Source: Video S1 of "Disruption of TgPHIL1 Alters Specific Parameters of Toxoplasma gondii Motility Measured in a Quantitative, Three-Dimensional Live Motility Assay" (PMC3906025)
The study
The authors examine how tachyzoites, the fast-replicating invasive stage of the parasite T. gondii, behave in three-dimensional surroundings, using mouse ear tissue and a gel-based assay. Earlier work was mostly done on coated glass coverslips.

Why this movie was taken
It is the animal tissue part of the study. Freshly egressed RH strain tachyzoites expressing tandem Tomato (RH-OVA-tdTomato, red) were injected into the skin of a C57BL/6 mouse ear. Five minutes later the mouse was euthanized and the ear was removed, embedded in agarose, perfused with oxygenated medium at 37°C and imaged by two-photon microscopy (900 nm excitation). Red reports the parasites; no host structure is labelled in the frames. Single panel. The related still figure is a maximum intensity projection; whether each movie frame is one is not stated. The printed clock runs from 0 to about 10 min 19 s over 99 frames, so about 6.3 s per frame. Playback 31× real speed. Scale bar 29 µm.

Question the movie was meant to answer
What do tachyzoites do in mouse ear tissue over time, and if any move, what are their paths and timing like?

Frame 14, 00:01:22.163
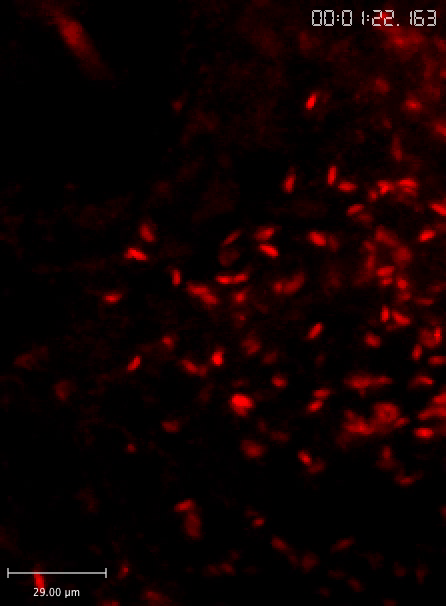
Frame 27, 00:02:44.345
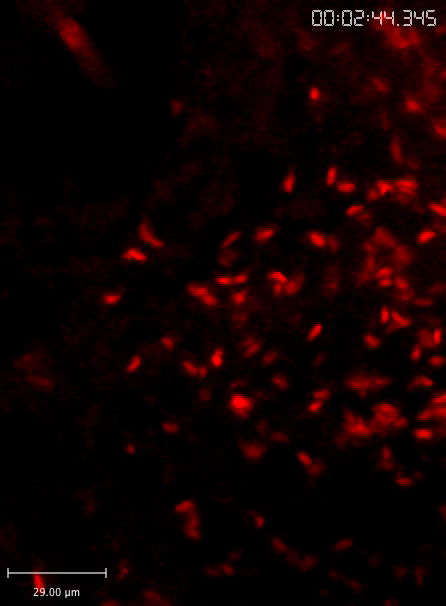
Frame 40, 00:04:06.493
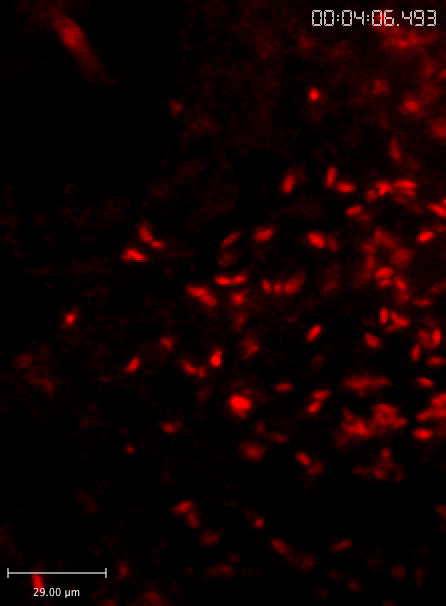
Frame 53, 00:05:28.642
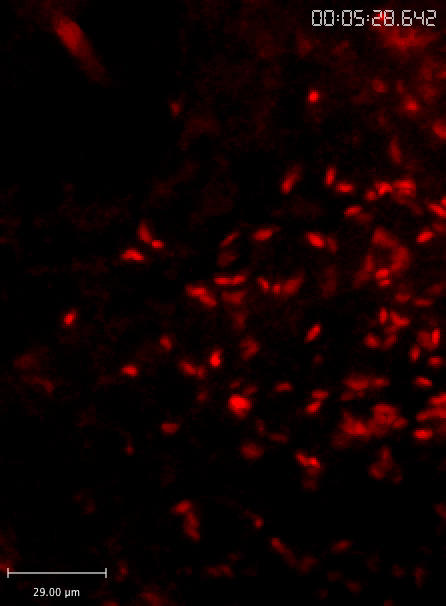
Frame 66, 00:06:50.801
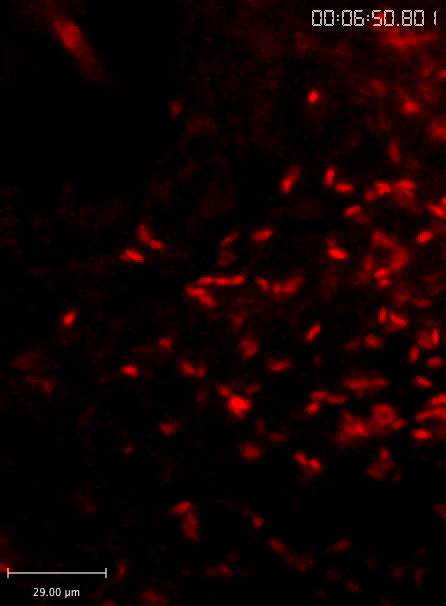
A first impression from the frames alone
Runs resume in the earlier direction after long rests (heading memory). The mid-group runner moves toward the sparse side at 0:57-1:15, rests more than four minutes while its rod swings, then sets off at 6:00 in nearly the same direction, for about 30 µm net over both bouts. The parasite that leaves the brightest cluster also rests and then continues in roughly its first direction by 9:47. If direction were reset at each stop, restarts should be spread over all angles. This would make the rest a paused journey rather than a new search, set by a persistent apical orientation or by a matrix channel. The sparse-flank cell is a counterexample: it turns sharply and later shifts a different way. The number of cases is very small.

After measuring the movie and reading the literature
One resting Toxoplasma parasite resumed its earlier heading
In one movie of mouse ear tissue, one Toxoplasma parasite rested for over four minutes and then set off within about 6 degrees of its earlier heading, but the four other parasites with long rests turned by 33 to 135 degrees, so heading memory is not shown.

Untested first: the cause. No apical end, matrix or depth is shown, and no second tissue movie or long gel movie exists. What follows concerns eight hand-picked cells in one ear.

One tachyzoite glides left for about 13 µm, rests for about 265 s, and glides left again past the brightest cluster. Its headings are 192° and 186°, and both bouts together carry it about 29 µm. It stands alone while it rests; on restarting it passes a parasite running the other way, and a label swap would need both to reverse. Drift is negligible. This cell is confirmed.

The rule built on it is not. The parasite leaving the cluster pauses for well under half a minute and turns 45° from its last step, about 63° from its first. The flank cell turns 65°. Among five rests of 90 s or more, only the runner restarted within 30°; the others turned 33, 57, 65 and 135°, and by a hand estimate these five do not differ significantly from random headings. Pooling them with five shorter pauses gives a median of 28°, nine of ten within 90° and p = 0.001 (0.008 with one per cell). So there is a forward bias over all pauses, carried largely by the short ones.

Polarity could give that bias without memory. Tachyzoites advance front end first (established). Restarts lie closer to the rod's axis than to the earlier heading in eight of ten cases, but this is only a trend, and cells C, F and J2 leave 40-70° off their axis. Tissue grain may contribute: runs in the middle-right band share a horizontal axis but go both ways, and resting rods there are aligned, although trail alignment over the whole field is weak. Polarity and grain cannot be separated here.

One detail resists the simplest account. The runner's rod lay about 45° off course until frame 30, returned to the old line by frame 32, and waited about 2.5 minutes more. Re-seating in its own path would explain this, but it is one cell.

The authors report pauses; I found no direction across them. The nearest work ties directional travel in gel to a ring of attachment. Malaria sporozoites in skin are forward-biased and shaped by structure. What is new is a single striking cell and an inconclusive tally, worth repeating with apical and collagen labels in three dimensions.

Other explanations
1. Tissue grain or channel, about 25% as main cause, possibly additive. FOR: in the middle-right band ten hand-selected run segments, not all independent and including runner and G bouts twice, share a near-horizontal axis (axial order 0.91, axis -3°) but go both ways (polar order 0.10); resting rods there are aligned (about 19 per frame, order 0.54, axis -1.6°, p about 0.004). A neighbour ran the opposite way in the same seconds. AGAINST: no host structure is shown; whole-field trail alignment is weak (coherence 0.13; 0.24 in the band); outside the band some runs are near-vertical; a two-way axis alone predicts as many reversals as continuations, yet one of ten exceeded 90°.

2. Chance plus selection of a striking cell, about 15%. FOR: one match of 6° among ten is expected about 28% of the time; long rests alone are not significantly biased. AGAINST: p = 0.001 for all ten, 0.003 without the runner.

3. Internal heading memory separate from body axis, about 3%. FOR: the runner's rod left and regained the old line. AGAINST: turns of 135°, 65° and 57° after long rests.

4. Identity swap, about 5% for the runner, higher for F, J and L.

5. Drift: rejected for the runner. Projection: untested; true 3D angles may be larger.

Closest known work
Nearest: PMC9839348 (opened, passages). T. gondii in 3D gel moves in periodic bursts through a circular attachment zone that constrains its directional options; MIC2-deficient cells move stop-and-start and less straight. Same: directionality tied to attachment. Differs: gel; I saw no minutes-long rests or restart angles in the passages read. What is left as new is one cell in tissue that kept its line across a 265 s rest, and a ten-restart tally that is not conclusive for long rests.

PMC3906025 (source, opened, passages): same movie, reports pauses; no direction across them found.

PMC10205706 (opened, passages): Plasmodium sporozoites in skin have a fast, mostly forward state and a slow state near vessels. Differs: other parasite; not restart after rest.

PMC3116815 (opened, passages): sporozoite paths are shaped by skin structure and rarely linear in the ear. Differs: species and measure; supports the guidance rival in kind only.

PMC11934331 (opened, passages): 60 s tachyzoite and bradyzoite tracks; no restart angles seen.

PMC9765297 (search abstract only): extracellular T. gondii in brain move slowly with low displacement.

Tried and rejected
Automatic linking made false jumps between crowded neighbours, so it only nominated cells. Drift as cause: rejected. Cluster leaver as a second clean example: rejected. Heading memory after long rests as a general rule: not supported (one of five within 30°). Complete reset at every stop: disfavoured for all ten pauses pooled (p = 0.001), but not excluded for the five long ones. Body axis as a better predictor than earlier heading: a trend only (eight of ten). Matrigel clips as control: too short.

